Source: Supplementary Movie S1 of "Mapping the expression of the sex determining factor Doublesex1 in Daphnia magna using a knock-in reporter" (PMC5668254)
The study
The authors used TALENs to insert mCherry into one copy of the doublesex1 (dsx1) gene of the water flea Daphnia magna, leaving the other copy intact, so that red fluorescence reports dsx1 activity in living animals.

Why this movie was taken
It is a time-lapse of early embryos of this reporter strain. Several embryos are filmed together in two panels, apparently the same field: left, green, H2B-GFP driven by the EF1α-1 promoter, which marks cell nuclei throughout the body and shows the anatomy; right, red, the mCherry channel. Yolk may add background in red. The printed clock runs from 00:45 to 26:04, read as hours:minutes, about 7 min per frame; whether zero is ovulation is not stated. No scale is given. The figure legend says two males and one female were taken from this movie, but the frames do not label the sex of each embryo.

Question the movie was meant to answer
When and where does the dsx1 reporter signal appear during early embryonic development, and how does it change over time?

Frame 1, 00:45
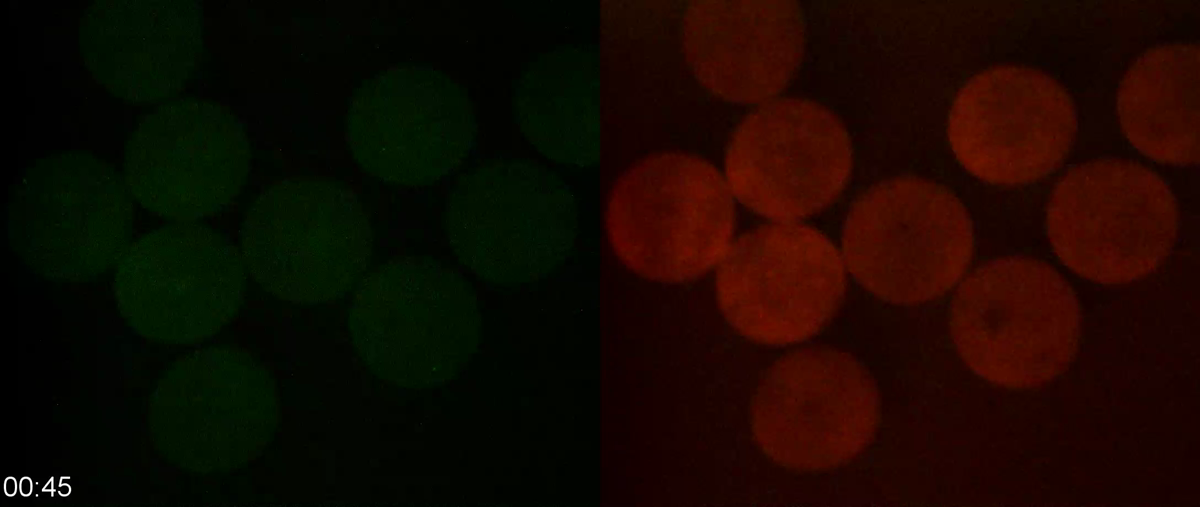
These are ten *Daphnia magna* embryos, each a yolk-rich egg that will build its body from cells around a central food store. *Daphnia* has no sex chromosomes: from other work, a mother's environment, acting through juvenoid hormone signalling, commits her genetically equivalent parthenogenetic eggs to becoming male or female. Male embryos then raise *dsx1*, a transcription factor gene that drives male traits such as the long first antennae. Here mCherry replaces the readout of one *dsx1* copy while the intact copy keeps working, and H2B-GFP, bound to chromatin, shows where nuclei and tissues are. Because mCherry must be made and mature before it glows, it will report *dsx1* activation with some delay.

At present the embryos are still smooth spheres with no body axis, limb buds or head. H2B-GFP gives only a faint, even haze with no resolvable nuclei, even in the close-up, so the embryos are probably at an early cleavage stage, before the zygotic reporter has built up. The stronger signal in the mCherry channel fills every embryo diffusely, with no patterning, which fits yolk autofluorescence better than *dsx1* expression. It differs up to about twofold between embryos, probably through yolk content, position in the field or both, and this cannot be read as sex. Darker spots in a few may be lipid droplets or yolk-poor areas.

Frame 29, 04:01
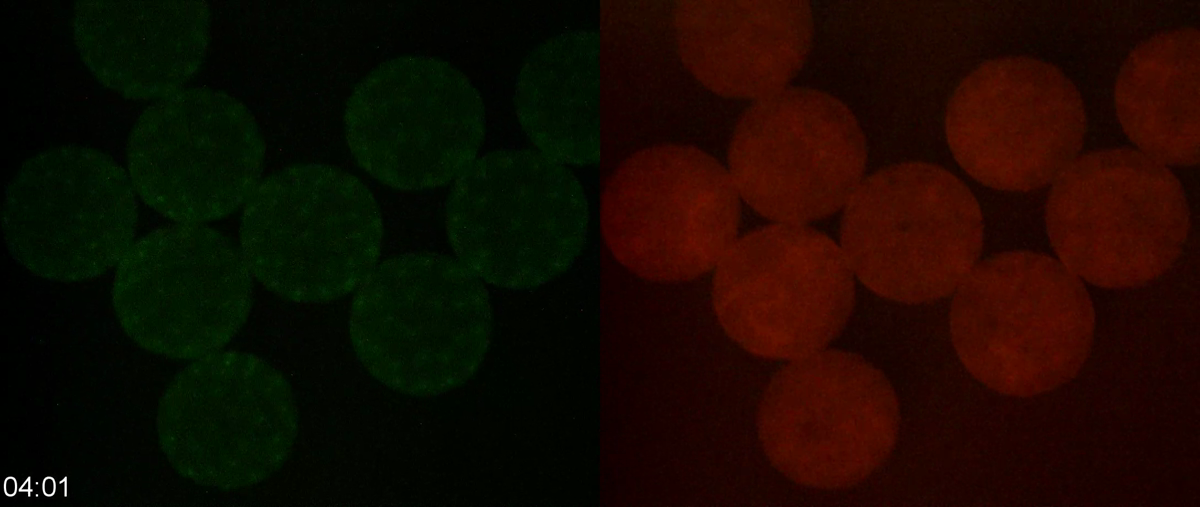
The embryos are in early cleavage, in which nuclei divide and spread from inside the yolk through the outer layer of the egg. H2B-GFP condenses from haze into a few blurred patches from about 01:50 in some embryos and 02:23 in the rest. By 03:26 these are discrete spots across every embryo, and by 04:01 they are smaller, more numerous and also line the rim. The spots blur and sharpen again in step, with crisp sets near 03:26 and 03:54, so nuclei are probably dividing near-synchronously about every half hour in all ten embryos. The earlier lack of nuclei may therefore reflect few, deeply buried nuclei as much as missing reporter; maternally supplied H2B-GFP could also contribute. In this species the first nuclei do divide inside the yolk (PMC4108089).

Each embryo also swells by roughly 11% in diameter, closing gaps with its neighbours while their centres barely separate, so water uptake is more likely than a magnification change.

The mCherry signal stays diffuse. It falls by about 15% in the four embryos that began brightest and hardly changes in the others, probably from bleaching or use of autofluorescent yolk. It shows no matching nuclear or regional pattern, so there is no detectable *dsx1* activation and no basis yet for sexing.

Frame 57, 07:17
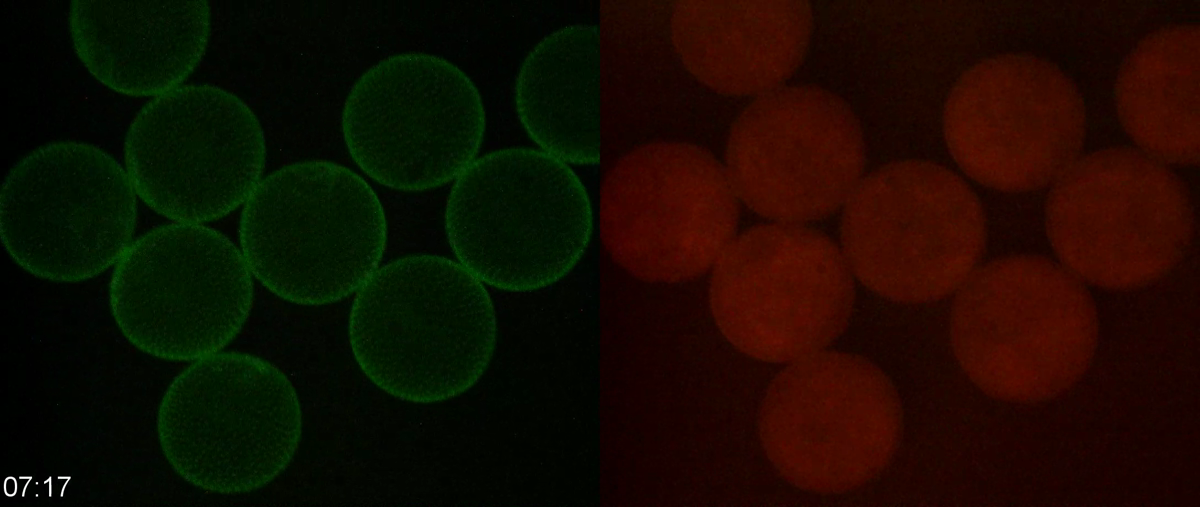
The embryos are turning from yolky spheres with scattered nuclei into blastoderms, a continuous superficial layer of nuclei around the yolk. The H2B-GFP spots fade and return about twice as numerous in two near-synchronous rounds: they are crisp at 04:22, fade at 04:36, return by 04:57 to 05:04, fade again near 05:20 and return finer by 06:00. The cycle thus lengthens from about half an hour to about an hour as the layer fills. Counting the spots facing us at 06:00 suggests roughly 500 to 700 nuclei per embryo, close to the blastoderm of about 512 cells described for this species (PMC4108089). By 06:42 they merge into a nearly unbroken bright rim. Embryos differ in spot clarity at 05:04, so they are slightly out of phase. Brightening of the rim fits more nuclei near the surface, probably along with new zygotic H2B-GFP. Swelling has nearly stopped.

At 07:17 a small patch of uneven signal lies near the edge of the central embryo and a few others. This may be the first local gathering of cells before gastrulation, but it is too faint to be sure.

The mCherry signal stays diffuse, falls only slightly and lacks the blastoderm rim, so it still looks like yolk autofluorescence. Blastoderm formation thus proceeds without detectable *dsx1* reporter signal.

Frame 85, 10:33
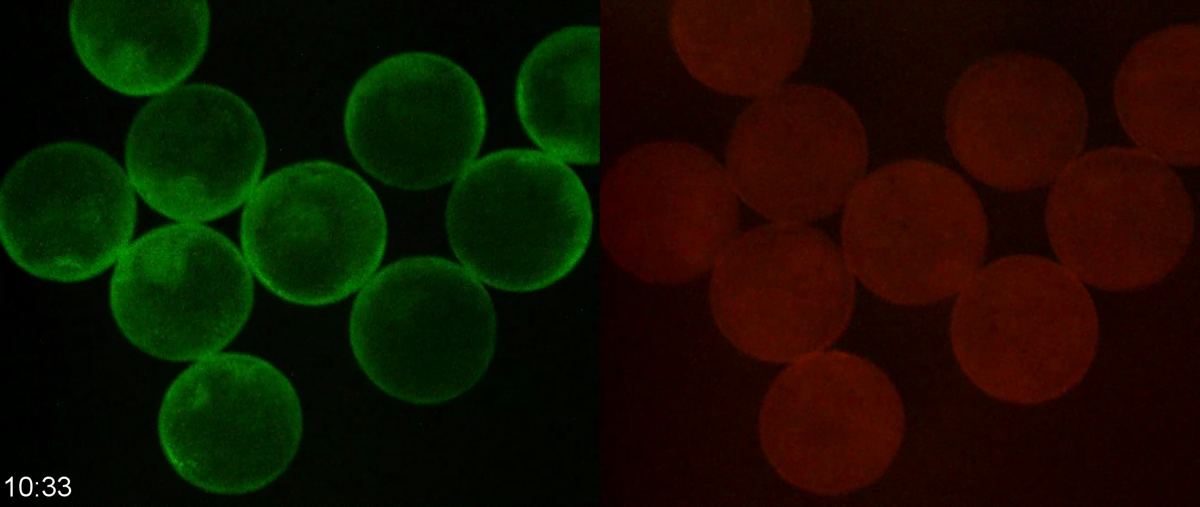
The blastoderm is losing its uniformity as gastrulation begins. Between 07:31 and 07:52, H2B-GFP marks one compact, off-centre patch in six embryos, including the place in the central embryo that was faintly uneven at 07:17. By 07:59 several patches have a darker centre, like the ring-shaped gastrulation zone known in this species (PMC4108089), so this is probably where cells move inward. Embryos without a visible patch may have it on the far side.

The patches broaden by 08:20, then lose their sharp outline by 08:55 to 09:30, as expected if internalised cells spread under the surface, although ingression itself is not resolved. From 09:30, H2B-GFP rises strongly and unevenly. By 10:33, broad bright territories cover part of several embryos, probably early germ-band tissue with more nuclei and growing zygotic reporter expression. In the central embryo, a bright area now lies nearer the middle, from tissue movement or rotation.

The mCherry signal now divides the embryos. Four keep dimming together: the far-left, upper-left and lower-left ones and the one above and right of the central embryo. The other six pull away from about 08:20 to 09:25, and by 10:33 stand 7 to 28% above that shared trend. In the top-left embryo a local rise appears at the same rim as its gastrulation patch. H2B-GFP is just as bright in several of the four, so bleed-through is unlikely. This is probably the first *dsx1* reporter signal, though still mixed with yolk background.

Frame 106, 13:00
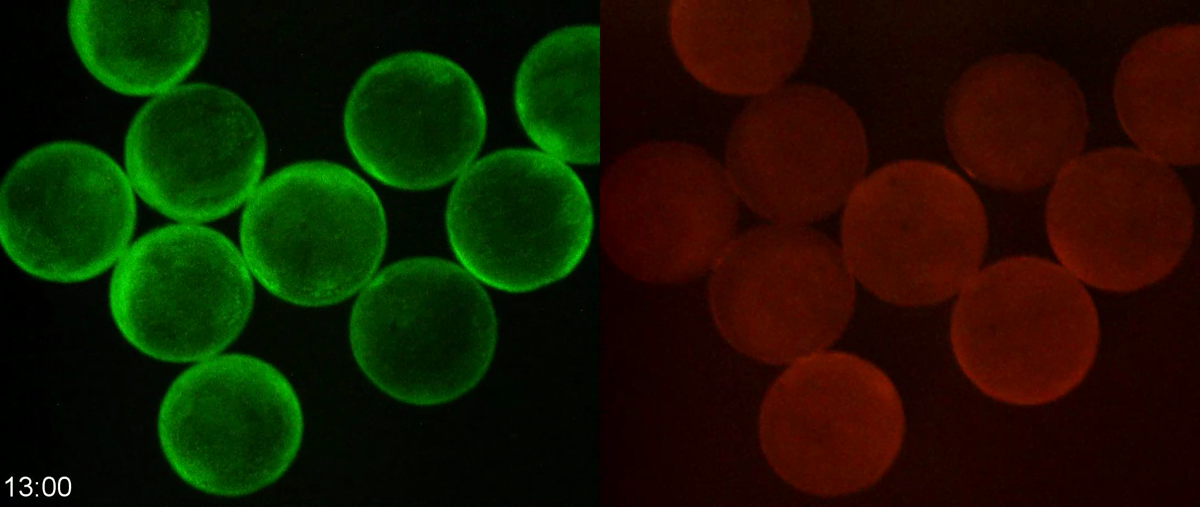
The H2B-GFP-marked embryonic tissue is shifting across the yolk, probably as cells rearrange after gastrulation. In the central embryo, the broad territory strengthens near the middle at 11:01, slides toward one edge by 11:43, and becomes a bright crescent at the rim by 12:39. That edge is the one where its gastrulation patch lay, and in most of the other embryos with a visible patch the bright territory also ends on its own patch's side, while the embryos stay in place. In *Daphnia* males, a *dsx1*-expressing cell cluster is known to move close to the blastopore at this stage (PMC9043111), so directed migration is plausible; rotation inside the egg envelope could contribute, as single nuclei are not trackable. H2B-GFP also keeps brightening, as expected from more nuclei and continuing reporter synthesis, with the lower-right embryo remaining weakest.

The mCherry difference widens. The bottom, central, lower-right, top-left, upper-right and right-hand embryos all brighten, reaching about 25 to 50% above the trend of the other four by 13:00. Their signal also becomes uneven: local maxima lie near the gastrulation side in the top-left, central and bottom embryos, and a rim arc grows in the right-hand embryo from about 12:00. The four dim embryos include some of the brightest in H2B-GFP, which argues against bleed-through. Local *dsx1* activity in probable males is the best reading.

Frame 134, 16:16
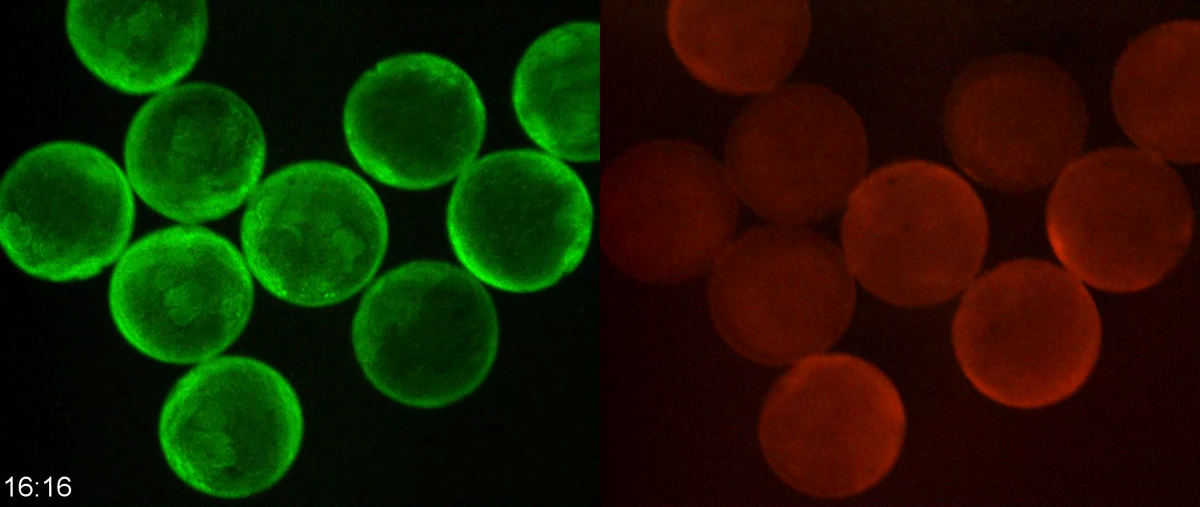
The embryos are moving from tissue rearrangement to building body regions: cells within the germ band gather into primordia with distinct edges. A faint H2B-GFP patch emerges by 14:38 in the embryo to the lower left of the central one, and by 15:41 it is notched into lobes. Similar lobed or folded areas sharpen in the central, bottom and upper-left embryos, and small bulges break the outline of the far-left and upper-right embryos from about 15:13. Local proliferation and epithelial folding probably drive this. In *Daphnia*, paired head plates called Scheitelplatten come first, followed by the antennae and mandibles (PMC4108089), so these are candidates, but the frames do not identify them.

The mCherry split is now clear. All six brightening embryos, the lower-right, bottom, central, right-hand, top-left and upper-right ones, reach roughly 1.5 to 1.8 times the trend of the four dim embryos by 16:16, while those four stay flat although some are among the brightest in H2B-GFP. Local sites also strengthen: the right-hand embryo's rim arc is now more than twice as bright as the rest of that embryo and has crept along the rim, and the bottom and lower-right embryos hold bright rim arcs too. In other males of this reporter strain, labelled cells move from the blastopore toward the posterior (PMC9043111), so these arcs may be such cells. Sex is still inferred rather than labelled.

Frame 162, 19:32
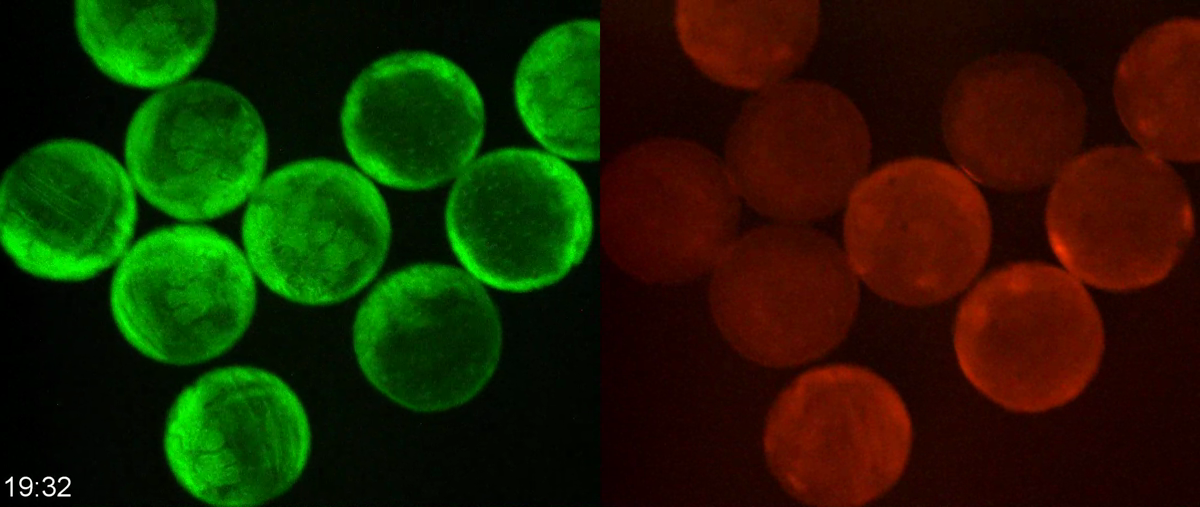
The embryos are now dividing the germ band into segments, and the *dsx1* reporter is becoming regional. In the bottom embryo, H2B-GFP shows parallel grooves from about 17:19, and the far-left embryo shows them by 18:50, probably boundaries between trunk segments or limb rudiments. The lobed areas in the central, bottom and upper-left embryos resolve into rounded, paired masses, probably head primordia.

From about 17:19 to 17:54, mCherry gathers into small foci. By 19:32 the central and lower-right embryos each have two, apparently paired, and foci also appear in the top-left, right-hand and upper-right embryos. Upper-left and lower-left embryos with similar lobes have none, so tissue thickness or GFP bleed-through is an unlikely cause. This supports localised *dsx1* activation in probable males. Paired first-antenna primordia, where this reporter is known to be strong in males (PMC9043111), are good candidates, but unproven here. The right-hand embryo's new focus lies across the egg from its older rim arc, so it has two separate sites; the same work reports a second male domain in the posterior growth zone, which could explain the arc. The bottom embryo stays bright, though its mCherry streaks follow the grooves and may partly reflect folding.

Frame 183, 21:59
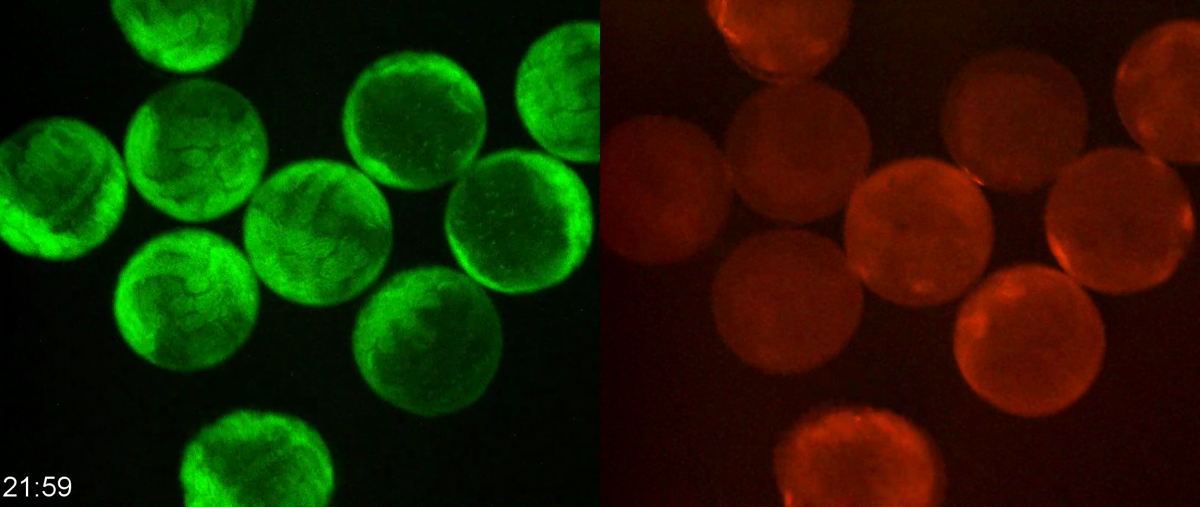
The embryos are reshaping segmented germ bands into bodies with limb buds, as epithelial folding and local growth deepen the boundaries between primordia. In the lower-left embryo, clefts around the lobes lengthen and shift from about 20:49, while tissue along one side condenses into a sharp-edged band beside darker yolk. The far-left embryo's grooves become finger-like loops by 21:10, probably limb rudiments, and its margin is scalloped. The central embryo's lobed region slides aside as oblique grooves come into view, so its tissue is moving or the embryo is turning.

By 21:59 the bottom embryo has abruptly shifted and become rough-edged. Shedding of the outer egg membrane, known at about this stage in *Daphnia*, could explain this, but rupture is not visible.

The *dsx1* reporter stays focal: the lower-right embryo's two foci strengthen, the right-hand embryo keeps two bright edge sites, and one central focus sharpens while its partner fades, perhaps by turning from view. Four embryos, three with well-exposed folds, remain dim, further supporting sex-linked activation over tissue thickness.

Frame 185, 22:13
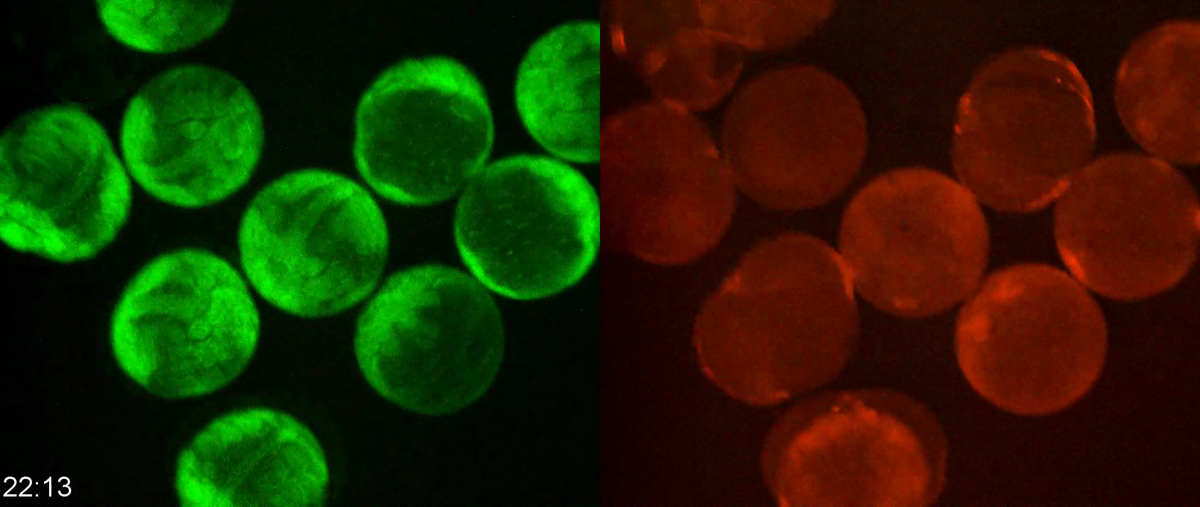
The embryos are now probably shedding their outer egg membrane, which supports the earlier reading of the bottom embryo's sudden change. At 22:06 the lower-left embryo bulges through a shallow constriction, as if squeezing from a split shell, and by 22:13 its body is rounder. The far-left embryo and the dim one above and right of the central embryo deform by 22:13. A pale halo widens around the bottom embryo, and a thin-walled sac appears beside the top-left one. Halo and sac show in the mCherry channel with little or no H2B-GFP, as expected of acellular membrane. *D. magna* is known to shed this membrane, the chorion, once its thoracic segments have formed (PMC4108089); swelling pressure probably drives rupture, giving the growing body room.

New bright edges and specks in the mCherry channel are therefore probably membrane rather than *dsx1* expression. The right-hand embryo's edge sites are different: they arose hours before any membrane split and stay put while that embryo is smooth, so they are still best read as reporter. The lower-right embryo's internal foci and one central focus also persist in still-smooth embryos. Bright and dim embryos both shed, so shedding does not track reporter level.

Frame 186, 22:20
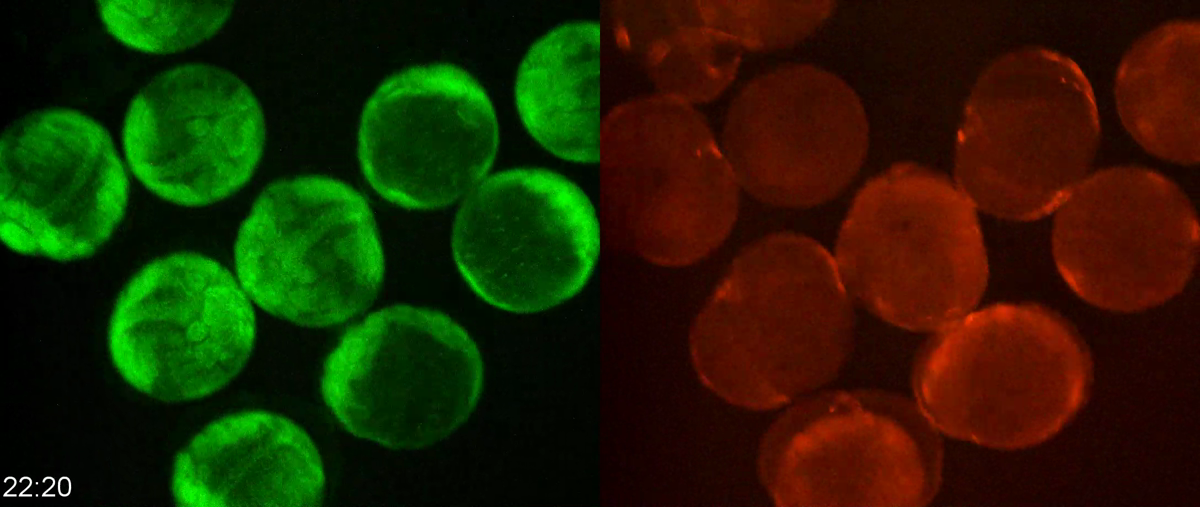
Membrane shedding has now reached the lower-right and central embryos. Within one seven-minute frame, the lower-right embryo jumps away from its neighbours, widens and turns: its H2B-GFP-rich lobed tissue swings to the rim, leaving yolk in view. A pale envelope without H2B-GFP now surrounds it in the mCherry channel, so a shell under tension probably split suddenly. The central embryo elongates and its outline bulges, while the dim embryo above and to its right regains a rounder body, as expected once squeezing ends. The right-hand embryo stays smooth and has probably not shed.

The lower-right embryo's two mCherry foci give way to a bright rim. mCherry is too stable to vanish this fast, so rotation and the new membrane, rather than *dsx1* shutdown, explain the change. The right-hand embryo's edge site facing this neighbour weakens a little as they separate, so overlap with the neighbour added some light, but the site stays clearly brighter than the rest of that smooth embryo, which supports *dsx1* reporter in its own tissue.

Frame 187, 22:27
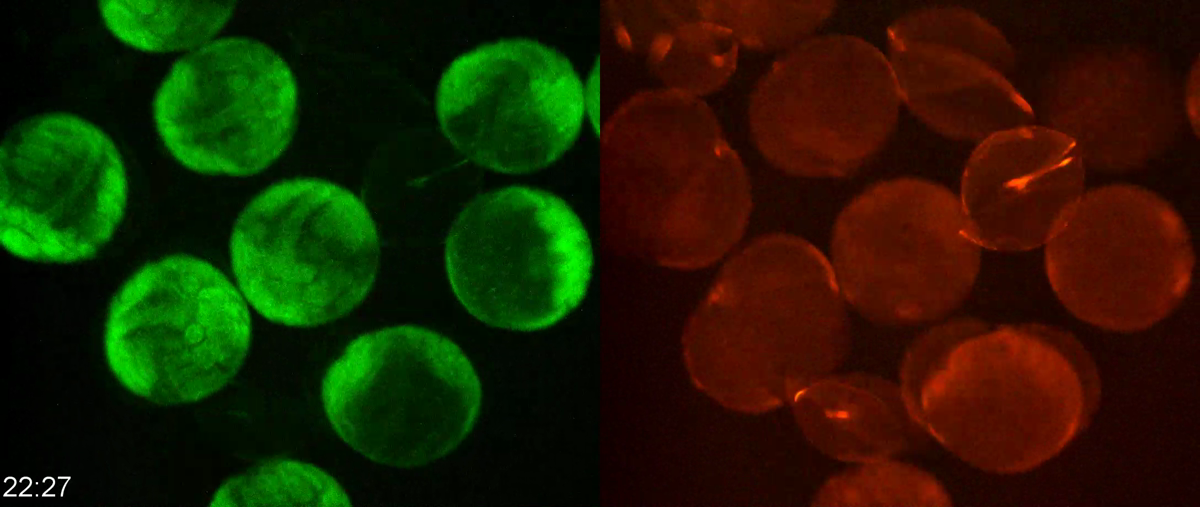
Several embryos have now left their outer egg membranes behind, which turns shedding from an inference into something visible. Empty, collapsed sacs with sharp creases lie beside the bottom embryo, between the central and right-hand embryos, and near the upper-left one. The bottom embryo has moved out of its halo, and the dim embryo above and right of the central one has jumped well away. The central embryo, bulging at 22:20, is round again, so it has probably squeezed free; which embryo left each of the two upper sacs is unclear. The lower-right embryo still sits within a loose envelope. H2B-GFP-marked folds survive intact, so the membrane splits while the tissue only bends and turns.

The brightest mCherry-channel signals now lie on cell-free creases, one faintly visible in the GFP channel too, so they are membrane autofluorescence or scatter, not *dsx1* activity. The freed dim embryo has lost its bright edges, confirming that. The lower-right embryo remains brightest inside. The central embryo shows no clear focus after its change of shape, probably because the sites have turned from view, but its body remains nearly twice as bright as the freed dim embryo, so it is still a probable male.

